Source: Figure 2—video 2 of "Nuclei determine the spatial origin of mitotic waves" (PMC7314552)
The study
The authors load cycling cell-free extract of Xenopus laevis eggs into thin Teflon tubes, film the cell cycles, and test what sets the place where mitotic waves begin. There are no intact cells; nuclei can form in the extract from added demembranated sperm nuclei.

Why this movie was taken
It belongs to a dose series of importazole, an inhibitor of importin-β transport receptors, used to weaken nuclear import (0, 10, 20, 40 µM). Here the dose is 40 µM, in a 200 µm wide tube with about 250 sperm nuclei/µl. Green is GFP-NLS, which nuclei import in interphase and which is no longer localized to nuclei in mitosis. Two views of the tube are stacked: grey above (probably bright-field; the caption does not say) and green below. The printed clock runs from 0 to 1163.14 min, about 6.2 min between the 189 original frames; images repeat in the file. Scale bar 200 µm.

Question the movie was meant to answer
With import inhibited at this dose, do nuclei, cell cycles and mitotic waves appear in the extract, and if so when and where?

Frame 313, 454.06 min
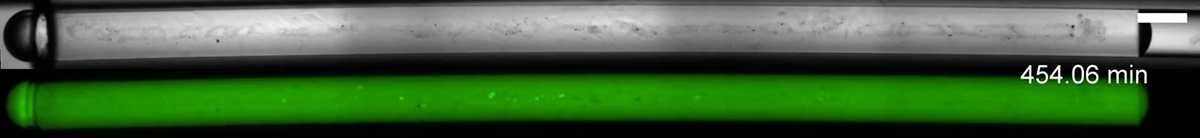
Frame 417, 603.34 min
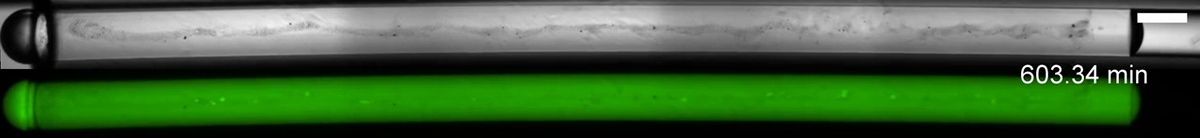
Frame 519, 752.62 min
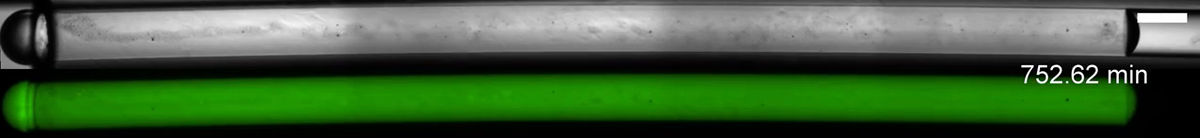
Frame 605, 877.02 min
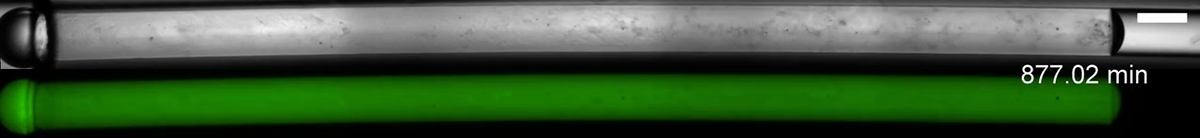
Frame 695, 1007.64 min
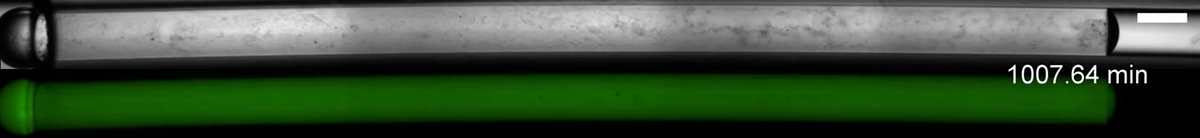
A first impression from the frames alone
The last front is slow and one-armed, and it removes the organelle strand for good: a possible switch from a mitotic to a death wave. Seen in frames: the first four fronts run both ways at about 43-66 µm/min, and nuclei re-import about 30-45 min later. The fifth shows one clear arm, toward the bulging end, at about 23 µm/min. The strand breaks up as it passes (frames 482, 505, 519, 528), and no nucleus returns behind it. Nuclei just beyond the middle import for only about 20-25 min (about 647-670 min), while those near the bulging end last until 746-778 min. The loss sequence is therefore slower than the import sequence before it. Established: apoptotic trigger waves in Xenopus extract travel at about 27.5 µm/min, mitotic waves at about 60 µm/min (PMC11237086). Inference: this may be an apoptotic wave overtaking cycling cytoplasm, or a mitotic wave into a failed exit. If apoptosis, loss of GFP-NLS in this round would not mark mitosis, and the count of five mitoses would be four.

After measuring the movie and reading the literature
A slow final wave ends cycling frog extract
In one tube of frog-egg extract, four quick waves of division that ran both ways were followed by one wave at half their speed that crossed in one direction and permanently broke up the organised contents, most likely the already known wave of cell death, although death itself was not measured.

What is missing comes first. There is no caspase, Cdk1 or DNA signal in these movies, so death itself is untested, and there is one tube at this dose.

Within that tube the event is real. When frame-to-frame change in the bright-field view is plotted against position and time, after correcting stage jitter and removing repeated images, four fronts appear as inverted Vs and a fifth as one slanted line. All eight earlier arms run at 41-50 µm/min; the fifth runs at 24.2 (95% CI 23.1-25.1) over about 3.2 mm, towards the bulging end.

The fifth front is first seen near x=850-875 px at about 660 min, only 38 min after the fourth crossed that place. The gap widens to 118 min at the bulging end; earlier gaps were 81-145 min. So the fifth front is not locked to the cycle. Earlier fronts throw cytoplasm sideways and it re-forms. The fifth breaks the strand into drifting blobs, with little consistent displacement, and no front follows. No nucleus imports behind it, though a few dim static spots remain.

Several results go the other way. Nuclear GFP is lost a median 25 min before the strand breaks, as in earlier rounds. The loss is neither measurably slower than import nor separable in speed from earlier rounds. Nuclei at the bulging end may therefore have entered a fifth mitosis before the front came, so four or five mitoses stays open. Fig 2F's last 40 µM point, near 730 min, probably counts this loss as mitosis (inference).

The best explanation, at about 70%, is a spontaneous apoptotic trigger wave. Such waves travel at 27.5 µm/min, and at 28.1 and 27.7 in cycling tubes that died (PMC11237086). The main rival is a last, slow, failed mitosis; the source paper's mitotic waves also slow to about 20-30 µm/min late on, so speed alone does not decide. The abrupt halving, the short gap and the permanence favour death.

Among five other movies, one tube (Video 1, lower) has a travelling terminal front, but it runs at 34-37 µm/min and faster at one end. Three tubes end without a resolvable front. A permanent ending is therefore not special to importazole; the slow one-armed form was seen once.

The source paper says only that mitotic waves were lost at 40 µM. Waves of apoptosis ending cycling extract are already in print. What is left is this example and an untested hint, from two tubes, that death begins soon after the last mitotic front.

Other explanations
1. Fifth mitotic wave or failed mitotic exit, then arrest (about 22%). For: the paper's mitotic speeds fall to about 20-30 µm/min by 600-750 min (Fig 2A, E), so speed alone does not exclude it; exit waves are slower than entry waves (32 ± 6 against 54 ± 13 µm/min, PMC7755385); round-5 GFP loss looks like earlier rounds; the gap at the left end (106-118 min) is a normal period; the gap on the right had already shortened to 81-87 min in round 4. Against: an abrupt halving while front 4 still ran at 41-49; a gap of 38-50 min on the right, where almost no nucleus had re-imported; weak directed motion; permanence. Mixed case, not excluded: mitotic entry on the left, then death.
2. Non-apoptotic collapse, such as ATP loss or necrosis (about 6%). For: permanent dispersal and stillness. Against: steady travel over 3.2 mm at near-apoptotic speed. Untested.
3. Artefact (<2%): jitter corrected and repeated images removed; stage, lamp and focus changes give horizontal stripes, not a slanted front; GFP dimming is uniform; the large image jump is only at the end of the file.

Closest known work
Nearest: PMC11237086 (opened). Same: cycling frog extract in PTFE tubes, mitotic waves at about 60 µm/min ended by 'a wave of apoptosis, which destroys the microtubule fluorescence', 28.1 and 27.7 µm/min; caspase waves 27.5. Differs: microtubule or caspase reporter, no importazole, no bright-field strand or nuclear GFP, and no start just behind a mitotic front noted in the passages read. 
PMC7755385 (opened): some replicates 'ceased cycling after a few cycles, possibly due to apoptosis'; entry and exit wave speeds; edge sources for apoptotic waves (citing Cheng and Ferrell 2018, not opened). Differs: no terminal front measured in the passages read. 
PMC7314552 (source, opened): no terminal front described.
PMC3268744, PMC3599861, PMC3156807 (abstracts only): spontaneous apoptosis of unfertilised frog eggs; whole eggs, no waves in tubes.
Left as new: a bright-field and GFP-NLS example under importazole (1 tube), and an untested hint that the death front starts soon after and where the last mitotic front passed (2 tubes).

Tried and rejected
GFP dimming as a marker of death: uniform along the tube. Loss slower than import in round 5: not supported. Speed from single nuclei: limits too wide in every round, so bright-field fronts were used. First bright-field texture map: unusable contrast, redone. A match of the Video 1 terminal front to 24-28 µm/min: not found. Actomyosin contraction as the cause of the mitotic jumps: unlikely, cytochalasin B is present.

